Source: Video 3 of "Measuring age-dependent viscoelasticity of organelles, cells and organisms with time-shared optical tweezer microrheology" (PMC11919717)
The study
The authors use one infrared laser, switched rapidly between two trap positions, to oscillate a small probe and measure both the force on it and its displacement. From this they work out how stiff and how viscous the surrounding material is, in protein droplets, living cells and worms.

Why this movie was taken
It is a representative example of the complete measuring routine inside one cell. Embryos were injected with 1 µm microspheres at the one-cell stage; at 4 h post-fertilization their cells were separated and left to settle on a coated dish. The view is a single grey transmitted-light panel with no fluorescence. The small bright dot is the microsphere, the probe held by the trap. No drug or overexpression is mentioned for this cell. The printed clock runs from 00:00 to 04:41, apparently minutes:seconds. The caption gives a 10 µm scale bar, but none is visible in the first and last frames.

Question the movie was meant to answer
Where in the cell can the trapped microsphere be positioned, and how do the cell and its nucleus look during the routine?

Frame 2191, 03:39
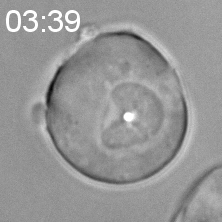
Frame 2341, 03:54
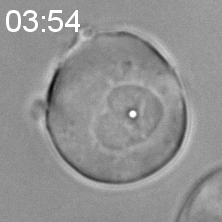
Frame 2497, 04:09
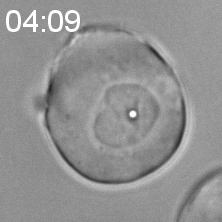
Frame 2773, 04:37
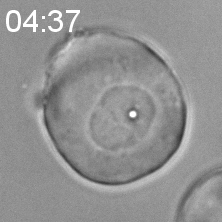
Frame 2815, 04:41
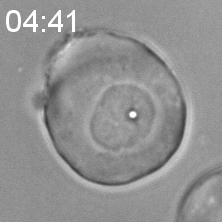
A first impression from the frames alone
Opposite sides of one nucleus recover at very different speeds. Seen: the stretched far side is round again within about 3 s, whereas the near-side cleft loses about half its depth in about 5 s, is still a notch at 03:54 and is almost gone only at 04:41. Known: nuclei show fast elastic and slow viscous responses, with lamins and chromatin contributing. Inference: stretch and infolding may relax by different routes. The cone is pulled flat by envelope tension, while the cleft must expel cytoplasm, unfold slack envelope or undo chromatin rearrangement. The cleft was also loaded several seconds longer, so loading time alone could explain the asymmetry. A single relaxation time would not describe this nucleus.

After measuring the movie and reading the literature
Nuclear dent outlasts bulge after bead is pushed through
In one cell nucleus that a bead was forced across, the brief bulge on the far side mostly sprang back within a second while the longer-pushed dent on the near side took several seconds and left a trace for most of a minute; only two of three nuclei kept such a dent, and unequal pushing can explain the difference.

What is missing comes first. No movie loads one nuclear patch equally inward and outward and then leaves it alone, so why the two sides differ is untested.

What is seen is sound, in one nucleus. The bead crosses between frames 2181 and 2211, touches the far wall at 2216 and is returning at 2221. The far wall rises from 7.3 to 11.8 px over its chord and is at 8.5 px within 1-2 s, faster than the first reader's 3 s. It then keeps a corner of about 1 px for some 30 s, which counts against 'round again'. The near cleft goes from 11-12 px in the first 2 s to 7 px at 5-10 s, stays near 6 px to 42 s and is about 1 px after 50 s; the missing area falls with a time of about 3-6 s, then slowly. A slit still breaks the nuclear rim at the end. The nucleus drifts and turns, so the late closure is not a clean measurement; the first ten seconds are.

The two walls were not treated alike. The near wall was pushed for about 7 s, deeper, and was the punctured wall; the far wall was pushed for about 1 s at most. The paper's creep curves are fast and then slow, and nuclei are known to pass from elastic to viscous at about 2 s or to creep over about 10 s. An ordinary viscoelastic nucleus with this history would behave as seen.

Across the three nuclei with an insertion, two keep a dent beyond 10 s. In Video 4 the dent closed within 3-4 s of crossing, against any general rule. In Video 5 the near patch pushed outward for 2-3 s flattened from 14.2 to 2.8 px in 0.7 s, while after a second inward push it went from 12.7 to 3.8 px in 2.8 s and kept 1-5 px to the end. This one patch favours a real inward-outward difference. But most of that dent also recovered quickly, the patch was already dented 2-4 px before the push, and the other bulge in that nucleus took about 2-3 s to level out. Video 7 contains no insertion.

The source paper measures loading and integrity, and Supplementary Fig. 25b shows a notch 3 s after insertion. I found no recovery analysis in the text passages, Fig. 4 or Extended Data Figs 4-7. The finding is a real but ordinary instance of two-speed nuclear mechanics; a single relaxation time indeed fits this nucleus poorly, but separate inward and outward routes are not shown.

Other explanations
1) Direction-specific relaxation (bulge flattened by tension; dent holds folded envelope, displaced chromatin or trapped cytoplasm): about 17% as main cause. For: Video 5, n = 1 nucleus, 1 patch; wedge turns into a slit in Video 3. Against: Video 4 dent closes in 3-4 s; the second bulge of Video 5, at the bottom wall, was slower, 8.3 px under load then 6.7, 5.8, 5.8, 4.8 over 2.8 s against a level of about 4.7; the Video 3 bulge has a tail of about 1 px. Mechanism itself (tension, folds, chromatin) untested: no envelope or chromatin label in Video 3. 
2) Local damage at the puncture site: about 10%, not separable, because the slow wall is always the punctured one. The authors draw envelope breakage but report no visible nuclear GFP leak. 
3) Rotation or focus: cannot explain the first 10 s but contributes late. The contour centre moves about 12 px left and the notch migrates upward. About 3% as main cause. 
4) Trap motion: the far wall was unloaded by a bead drawn back by the trap, so neither recovery was free; the bead was later oscillated; in Video 4 the notch looked deeper again at 16.0 s (frame 21), though the row-edge measure there is only 0.2 px.

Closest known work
Nearest opened: PMC7175345 (passages): micropipette aspiration of nuclei; elastic then viscous response with a crossover of about 2 s. Same two regimes; differs in method and has no dent-versus-bulge comparison in the passages read. 
PMC4490570 (passages): optical tweezers on isolated fission-yeast nuclei; viscous creep of about 10 s attributed to chromatin flow. Same timescale; no two-sided comparison in the passages read. 
PMC9376816 (passages): migrating nuclei form and lose deep local dents round microposts, drop-like surface tension. Same geometry; no optical loading. 
PMC11919717 (source): same experiment, loading only. 
PMC13761373 (not opened; search text only): nuclear blebs described as plastic, so outward deformations can also last. 
Left as new: only the description that a dent and a bulge in one nucleus recover differently after bead passage, n = 1 here and one partial repeat. None of ten title/abstract searches returned that comparison.

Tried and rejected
First contour tracing failed on flare frames; replaced by a constrained one. An exponential fit to cleft depth was unconstrained, so hull deficit was used. Bead-row edge values at 2216-2226 are contaminated by the bead. The first Video 4 measure (hull depth and deficit) is contaminated by a dim Hoechst region at the lower left, including a false rise after frame 23; replaced by a notch-restricted edge measure, which lengthens dent closure from my earlier 1-2 s to 3-4 s. The first Video 5 bulge measure was noisy; replaced by signed height at the bead column, which showed that the bottom bulge recovered more slowly than the top one. No frozen or spliced frames seen around the event.

